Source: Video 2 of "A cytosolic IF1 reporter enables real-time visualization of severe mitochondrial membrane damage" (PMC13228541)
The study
The authors wound the epidermis of living adult C. elegans with a UV laser and follow mitochondria there, using markers for different mitochondrial compartments.

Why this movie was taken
It is part of the basic description of mitochondria after wounding. Three marker pairs are shown side by side, single channels on top and the merge below the left channel of each pair; the plain dark red panels are empty. Left pair: TOMM-20::mKate2 (magenta, outer membrane) and mito::GFP (green, matrix). Middle pair: ATP-3::GFP (green, inner membrane, an ATP synthase subunit) and TMRE (magenta, dye reporting membrane potential). Right pair: ATP-3::GFP (green) and TOMM-20::mYonghong (magenta, outer membrane). Overlap looks white in merges. Spinning-disk confocal, single planes. The printed clock, read as min:s, runs from -00:05 (before wounding) to 04:55; 61 frames fit about 5 s apart, although the caption says 5 frames per second. Scale bar 10 µm. The wound position is not marked in the frames shown.

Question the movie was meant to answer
How, if at all, does each marker's signal and the shape of the mitochondria change after a laser wound, when and where?

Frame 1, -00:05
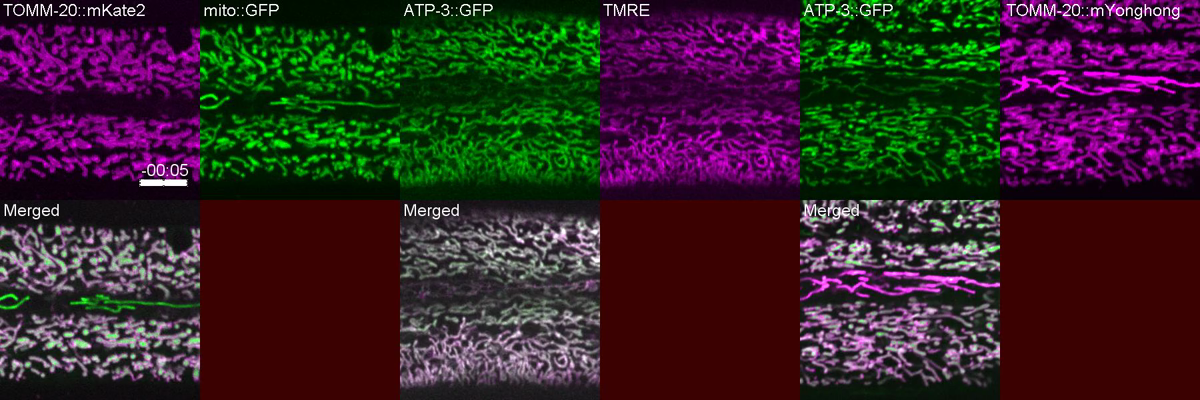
The adult worm's epidermis is mostly one giant syncytium, hyp7, a thin layer beneath the cuticle whose many nuclei and mitochondria share one cytoplasm. A local puncture can therefore affect organelles well beyond the damaged spot, and in earlier work on this tissue wounding let calcium in and mitochondria responded within minutes. Each mitochondrion normally pumps protons across its inner membrane, and ATP synthase, which includes ATP-3, spends that gradient. TMRE accumulates according to the potential, while TOMM-20 marks the outer membrane and mito::GFP the matrix. Together they can separate loss of potential from a change in shape or damage to one compartment.

Five seconds before wounding, the mitochondria are intact and polarised: TMRE fills discrete tubules that coincide with ATP-3. In the TMRE animal they form a dense mesh of curved, sometimes branched tubules, while in the other two many are shorter rods, so each animal needs its own baseline. Outer-membrane and inner-compartment markers largely overlap. A lengthwise strip holds sparser, long, thin mitochondria, probably in the seam syncytium. There mito::GFP lacks visible TOMM-20::mKate2 in one animal, yet TOMM-20::mYonghong is strong and ATP-3 weak in another, which suggests uneven transgene expression rather than missing membranes.

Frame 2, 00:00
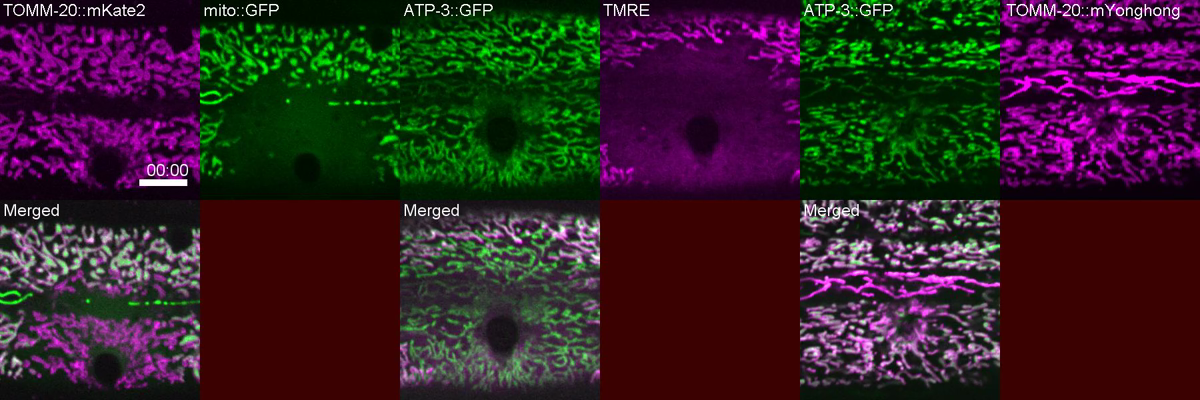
Within five seconds of wounding, hyp7 mitochondria far beyond the damaged spot lose their potential in one animal and their matrix contents in another, but keep their membranes. The laser leaves a round void about 7-8 µm across in the first two animals, either a hole or a bubble. Around it, over roughly 30 µm or more, TMRE leaves the tubules for a diffuse haze while ATP-3 still outlines them. In the other animal, mito::GFP vanishes from mitochondria that retain TOMM-20::mKate2. Its raised haze suggests matrix protein has escaped into the cytosol, since acid quenching alone would only dim it.

GFP is too large for the classical permeability transition pore, which passes molecules up to about 1.5 kDa (PMC10406888), so the inner membrane has probably opened more widely wherever mito::GFP is lost. Loss of potential needs only an ion leak, and with the markers in different animals the two losses need not share a border. The sharp edge in each suggests a threshold, perhaps set by calcium entry, though laser shock remains possible. Seam mito::GFP also disappears locally or breaks into beads.

In the third animal, ATP-3 and TOMM-20::mYonghong persist together, with tubules arranged radially around a smaller wound.

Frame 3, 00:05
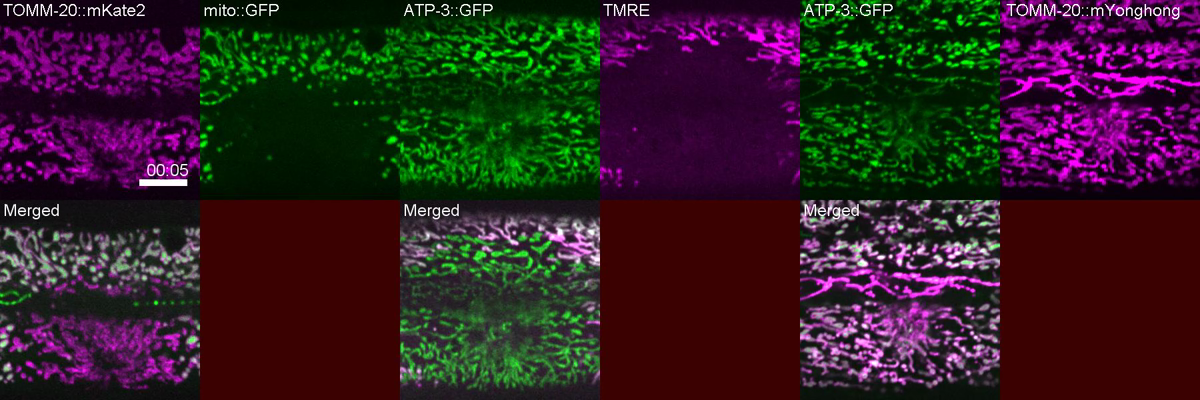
Released matrix protein and TMRE now leave the damaged zone: the mito::GFP haze loses most of its excess within five seconds and the TMRE haze falls more slowly, while TOMM-20::mKate2 and ATP-3 remain on the affected mitochondria. The fall strengthens the case for release over quenching. GFP and dye have probably dispersed through the syncytium or leaked through the wound, though bleaching could contribute. Polarised mitochondria beyond the border brighten slightly relative to ATP-3, perhaps by taking up some of the released dye. A few tubules along the TMRE border lose their dye only now, but most of the loss came in the first burst.

A second response appears outside the emptied area. Mitochondria that keep mito::GFP shorten and round into beads near the border, with TOMM-20 still around them, so rounding does not require matrix loss. Seam tubules also pearl into evenly spaced beads. Calcium or osmotic stress might drive this; beads alone do not prove fission.

The round voids in the first two animals have filled with crowded, blurred mitochondria, so they were probably transient laser-made bubbles rather than holes of that size; this is too fast for typical actin-driven closure.

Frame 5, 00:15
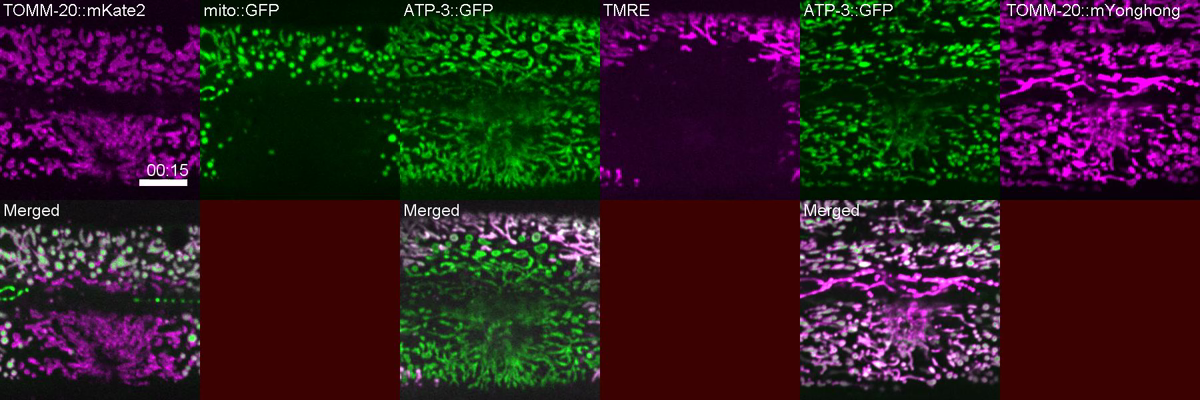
Mitochondria just outside the emptied core are now swelling from tubules into spheres over about ten seconds, a slower phase than the initial burst, and the first of them are already rebuilding their potential. In hyp7 near the border, mito::GFP forms filled balls ringed by TOMM-20::mKate2, while in the TMRE animal ATP-3 becomes hollow rims. Filled matrix inside a membrane rim favours swollen spheres over ring-shaped tubules; water probably enters the matrix and pushes the cristae outward. The remaining seam tubule beside the gap also becomes beaded.

Many ATP-3 rims lie where TMRE is gone, whereas the comparable band in the first animal keeps mito::GFP. Loss of potential therefore probably reaches farther than matrix release, though these are different animals. Two such rims at the border held no dye five seconds ago and now contain it, so their inner membranes can again hold a gradient; a brief ion leak that closed would explain this. The core mitochondria stay thin and irregular, perhaps because a leaky inner membrane cannot hold osmotic pressure, and they regain no dye.

The TMRE haze fades further. In the third animal, mitochondria near the wound also become rounder with both markers retained.

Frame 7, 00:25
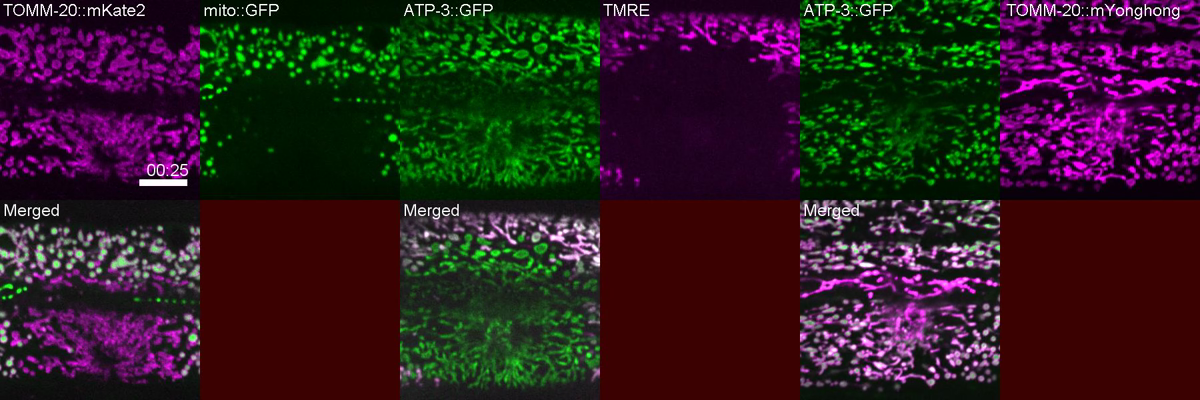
The wound response has settled into a slow phase: the zone that lost its matrix and potential stops growing, mitochondria around it keep rounding, and a few at its edge repolarise. In the hyp7 band beside the emptied core, more of the remaining short tubules become mito::GFP-filled spheres ringed by TOMM-20::mKate2. In the third animal, rods on the wounded side also shorten and round with both membranes labelled, although the long seam tubules largely persist.

Almost no further mitochondria lose TMRE, and no emptied mitochondrion regains mito::GFP. A self-propagating wave of depolarisation is therefore unlikely at this stage; the initial trigger, perhaps a calcium peak, probably fell below threshold at that distance.

At the edge, the rounded, ATP-3-rimmed mitochondria that hold TMRE are ones that lost it and took it back: one nearly doubles its dye over these ten seconds, another holds what it regained, and at least one more now gains some. Their potential loss was thus transient, and swelling did not stop its return. Fully polarised neighbours just beyond remain tubular, while the core shows no dye.

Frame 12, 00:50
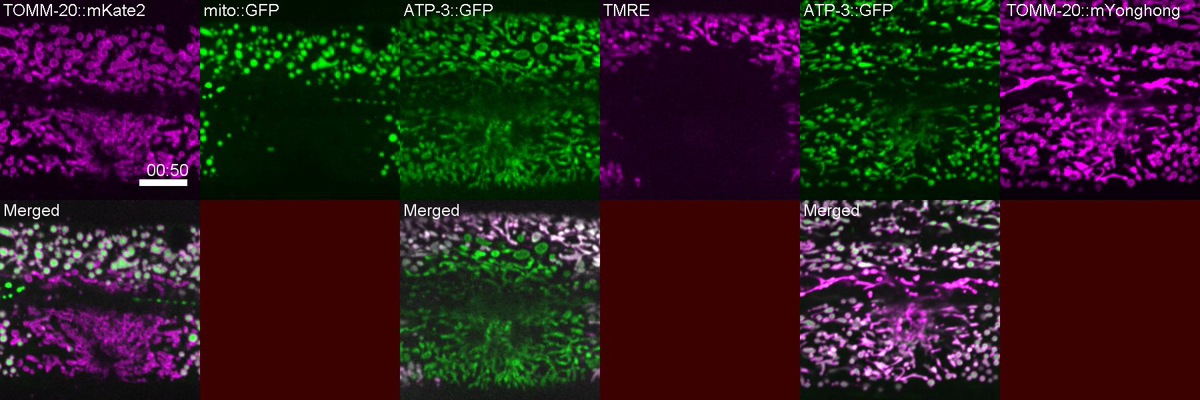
The rounding response keeps spreading slowly, and more mitochondria at the TMRE border rebuild their potential while the core stays dark for both TMRE and mito::GFP. A cluster of swollen spheres at one edge gains dye, and small single ones appear along the border, each at its own time, so repolarisation proceeds organelle by organelle. A few at the opposite edge meanwhile dim further. Beyond the border, several polarised tubules become shorter and plumper while still holding dye, so shape change does not require complete loss of potential. No emptied mitochondrion regains mito::GFP.

In the third animal, the seam tubules nearest the wound become beaded and broken up, opening a gap with long tubules still on either side. Nearby hyp7 rods also round, with ATP-3 still inside TOMM-20::mYonghong outlines. Continued osmotic or calcium stress could drive both changes, but thin links between beads may be hidden in a single plane, so fission remains unproven.

In the first animal, the seam's mito::GFP beads dim beside the emptied zone. This could be late matrix leakage, though bleaching or focus drift could also contribute.

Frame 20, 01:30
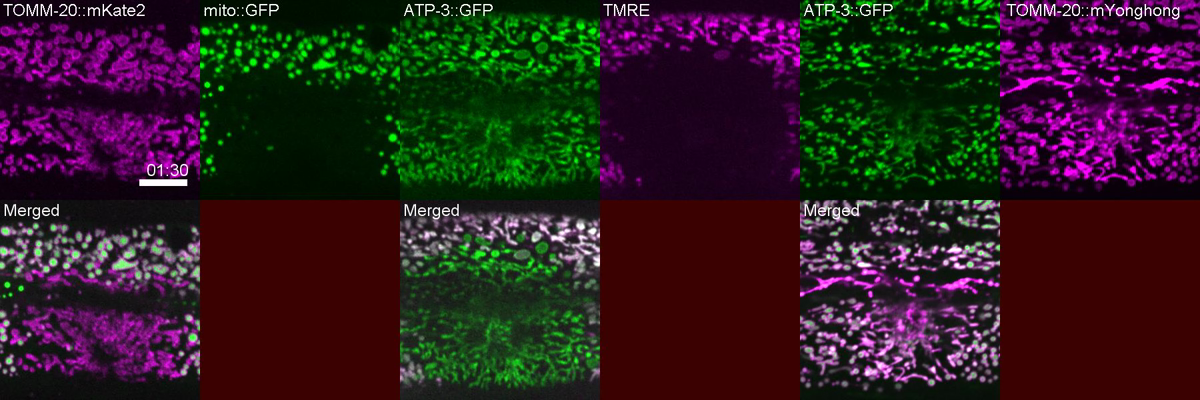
The core stays without potential or matrix protein, while mitochondria around its edge continue to repolarise one at a time. In the second animal, a large ATP-3-rimmed sphere just inside the TMRE border has no dye until 01:00, takes some up within the next ten seconds, and roughly doubles it by 01:30. Its rim stays in place throughout, so drift of a polarised neighbour into the plane is unlikely. Groups of rounded mitochondria on both flanks of the zone gain dye over the same period. Their inner membranes can probably hold a proton gradient again, perhaps because a pore has closed or calcium has fallen. That fits the first animal's comparable band of swollen spheres, which still hold mito::GFP: a mitochondrion that kept its matrix may be able to recover.

In the first animal, the last dim row of seam mito::GFP beads beside the gap fades out, while nearby hyp7 spheres stay bright. Bleaching alone should affect both, so late matrix loss is more plausible, though focus could contribute. In the third animal, mitochondrial shapes barely change, so rounding there has nearly stopped.

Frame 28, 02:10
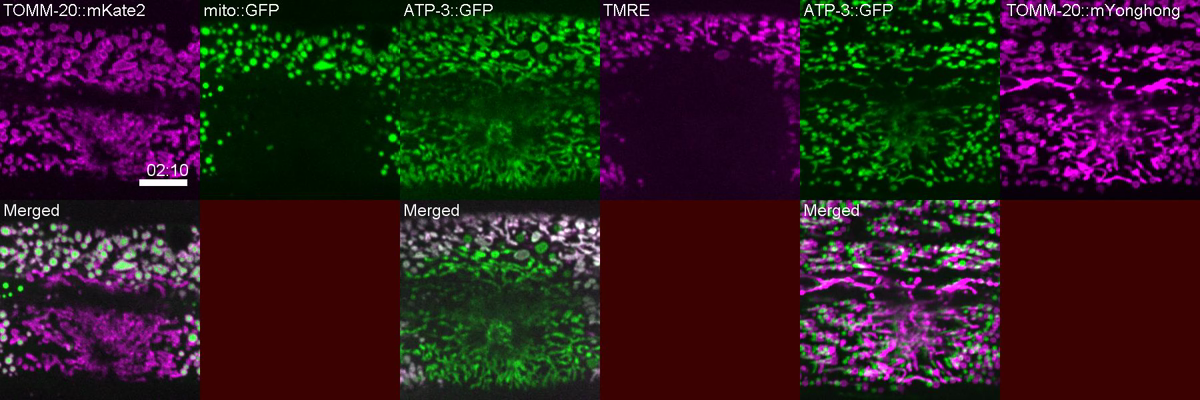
The wounded epidermis shows no new spread of membrane opening or depolarisation, and its repolarising rim still recruits members slowly. Another border mitochondrion that had been dark since the wound fills with TMRE soon after 01:30, while the large swollen sphere nearby levels off at a faint load. Recovery is thus staggered, and in some organelles partial. Mito::GFP and TMRE stay absent from the core, whose mitochondria still carry TOMM-20::mKate2 or ATP-3, so persistence of the membranes has not been enough to restore matrix contents or potential.

In the third animal, ATP-3 and TOMM-20::mYonghong seem to part in the merge, but the inner and outer membranes are probably not separating. The offset affects mitochondria across the field, near and far from the wound, varies within seconds, and leaves the shapes in each channel nearly unchanged. Slight worm movement between channel exposures explains this better. The rounded mitochondria neither return to tubules nor break up further, so their altered shape outlasts the initial shock.

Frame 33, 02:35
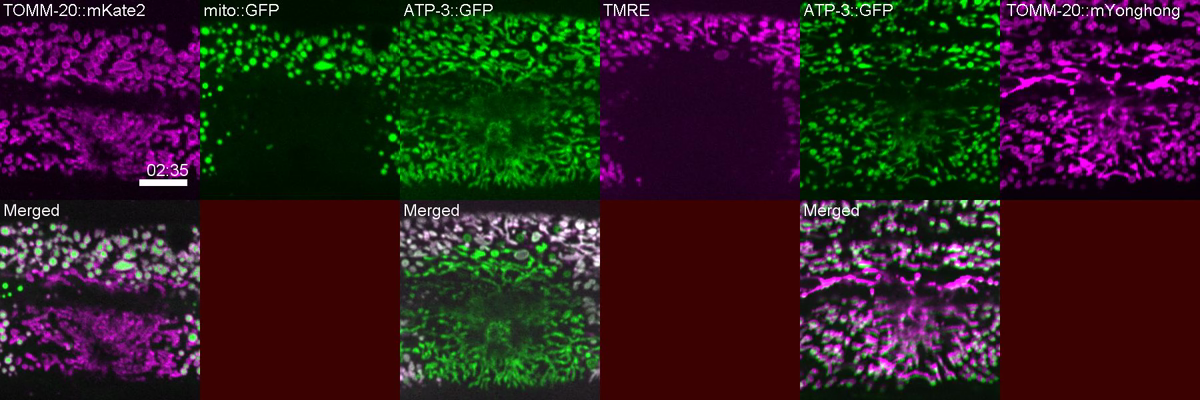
The wounded epidermis stays in its late state with only slow change at the rim, and the inner and outer mitochondrial membranes remain together. In the third animal, ATP-3 and TOMM-20::mYonghong come back nearly into register within about ten seconds, after a moment when the TOMM-20 image smears as a whole, and then part slightly again. Separated membranes would not realign across the whole field, so this supports worm movement as the cause.

With the channels aligned, rounded mitochondria away from the wound carry ATP-3 within TOMM-20 outlines, while those closest to it remain thin, radial and dim in ATP-3. That resembles the unswollen cores of the other animals and perhaps reflects the same leaky inner membrane, but no matrix or potential marker tests this here.

Neither mito::GFP nor TMRE returns to the cores. At the TMRE border, the large faintly loaded sphere holds its dye without clear gain, while a small mitochondrion beside it picks up a little, so repolarisation still advances by single organelles. The wound centre in the TMRE animal looks blurrier, probably from focus.

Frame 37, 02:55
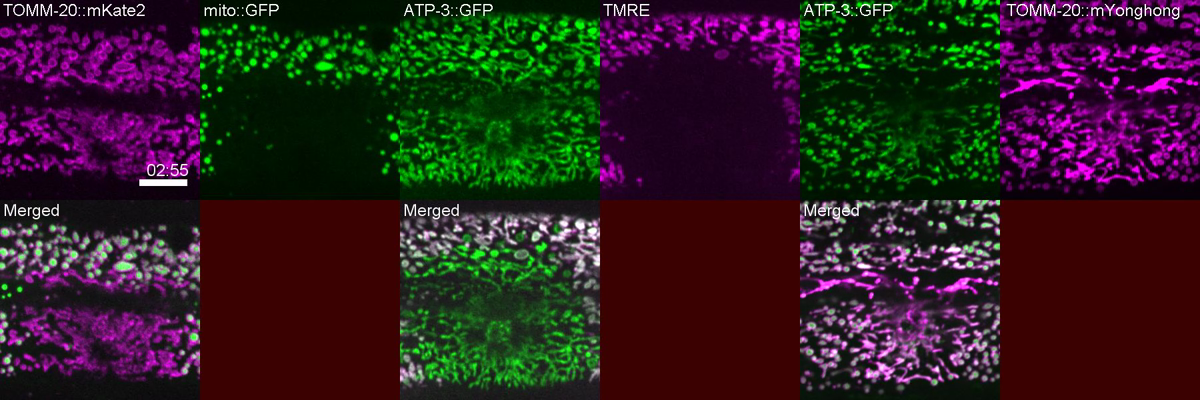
The wounded epidermis barely changes over these twenty seconds: no mitochondrion in either core regains mito::GFP or TMRE, and the large swollen sphere at the TMRE border stays only faintly loaded. Mitochondria along the flanks of the TMRE border brighten a little, but their ATP-3 brightens equally, so focus explains this better than further repolarisation. Polarised and depolarised mitochondria thus continue side by side in what is probably one shared cytoplasm, so any trigger still present is too weak to recruit new ones.

The two losses need not recover together. TMRE can re-enter as soon as an inner membrane holds a potential, but matrix protein import generally needs both that potential and a targeting sequence, which is usually cut off after import. Escaped mito::GFP therefore probably cannot return, and refilling would require newly made protein.

In the third animal, rounded mitochondria keep ATP-3 inside TOMM-20 outlines, and the channels slip in and out of register together, again fitting worm movement. ATP-3 detail at the second animal's wound centre sharpens again, supporting focus rather than membrane loss as the cause of the earlier blur.

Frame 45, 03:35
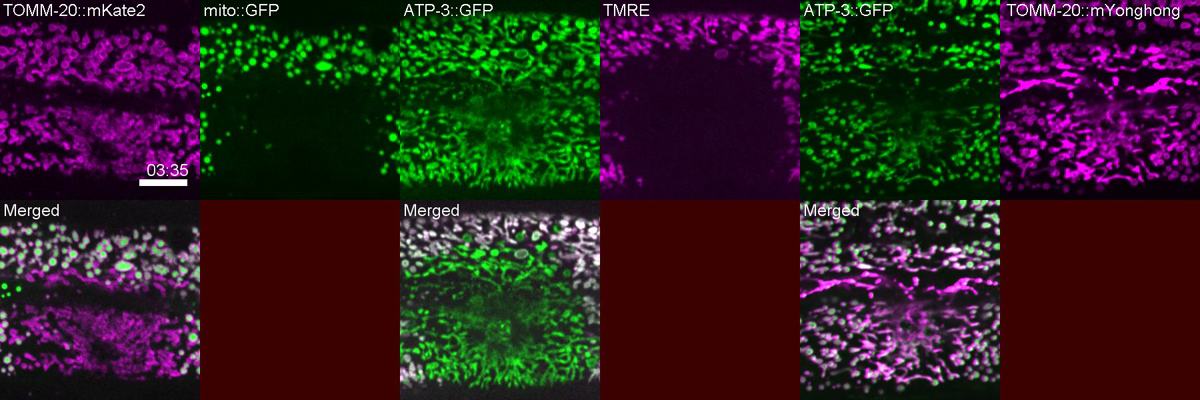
The wounded epidermis holds its late state through these forty seconds. The cores regain neither mito::GFP nor TMRE, and the rim's recovery has nearly stalled: the field's TMRE-free area is now about 8% smaller than just after the wound and hardly changes further, while the large border sphere remains faintly loaded.

This stability separates potential from shape. In the TMRE animal, long, branched ATP-3 tubules between the border spheres and the wound carry no visible dye, yet neither break up nor round. Dye-bearing mitochondria nearby include plump or spherical ones, some that regained their potential and kept the altered shape. Depolarisation alone is thus not enough to fragment or swell a mitochondrion on this timescale, and repolarising does not restore a tubule. In other cells, lost potential activates the protease OMA1, which cuts the fusion protein OPA1 and favours fragmentation; any such effect here is probably slower or limited.

Individual mitochondria also keep their places, with no visible movement toward the wound. In the third animal, ATP-3 and TOMM-20::mYonghong separate briefly and realign within seconds, again fitting worm movement.

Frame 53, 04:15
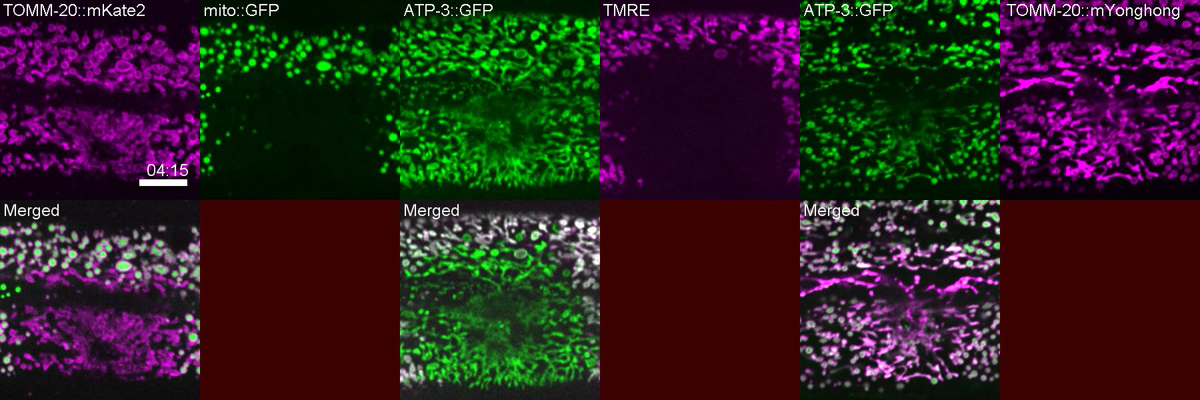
The wounded epidermis again shows no clear biological change over these forty seconds. The cores stay without mito::GFP and TMRE, the rim that regained potential keeps it, and the large swollen sphere at the TMRE border gains no obvious dye.

The stable border in the first animal shows how local the outcome is. Emptied, irregular tubules carrying only TOMM-20::mKate2 lie within a micrometre or two of round mitochondria still filled with mito::GFP, and neither type converts to the other. Matrix release therefore seems to be decided largely organelle by organelle, perhaps by each one's calcium load or distance from the trigger. Nor do emptied tubules acquire mito::GFP from filled neighbours, so there is no sign of fusion rescuing them by content mixing, although a leaky inner membrane might not retain protein received that way.

In the third animal, ATP-3 and TOMM-20::mYonghong part most clearly once and realign within about ten seconds, again fitting worm movement, while the rounded shapes persist.

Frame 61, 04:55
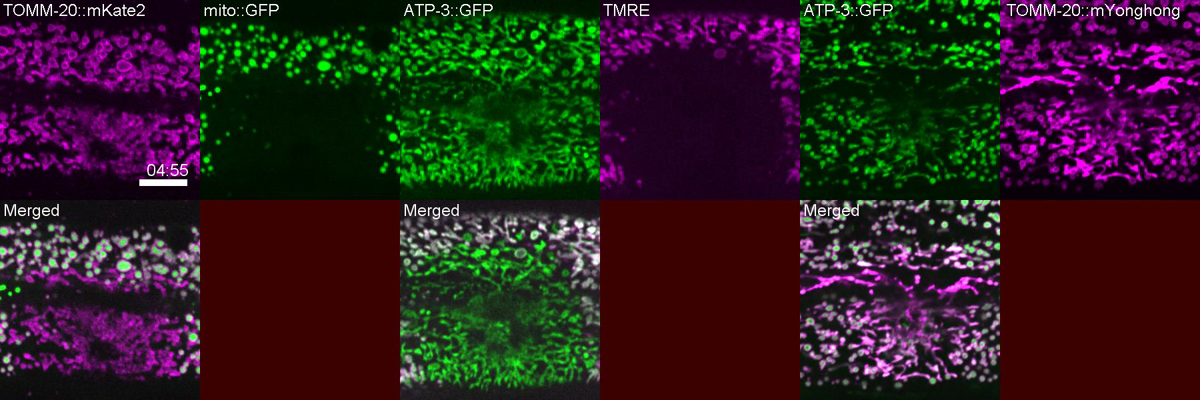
The wounded epidermis ends the movie in the same state, with no clear change over these forty seconds: the cores still lack mito::GFP and TMRE, while the repolarised rim keeps its dye. Almost five minutes is thus enough for some border mitochondria to regain potential but too short for visible recovery of the core. It is also too short for core mitochondria to be cleared, since TOMM-20::mKate2 and ATP-3 still outline them. In earlier work on this tissue, fragmented mitochondria lasted for hours and the network was normal again by 24 hours (PMC7044169), so persistent rounding is expected; the fate of the core stays open.

In the third animal, the seam keeps long TOMM-20::mYonghong tubules on either side of a gap with small beads nearest the wound.

Overall, matrix and potential loss came within seconds and locally, potential returned only at the edge, and rounding spread farther over tens of seconds and then persisted. A brief calcium surge could explain all three, with the strongest exposure opening inner membranes for good and weaker exposure only transiently. In other wounded worms, mitochondrial calcium uptake spread from the wound within seconds (PMC13655164), but no calcium reporter tests this here.

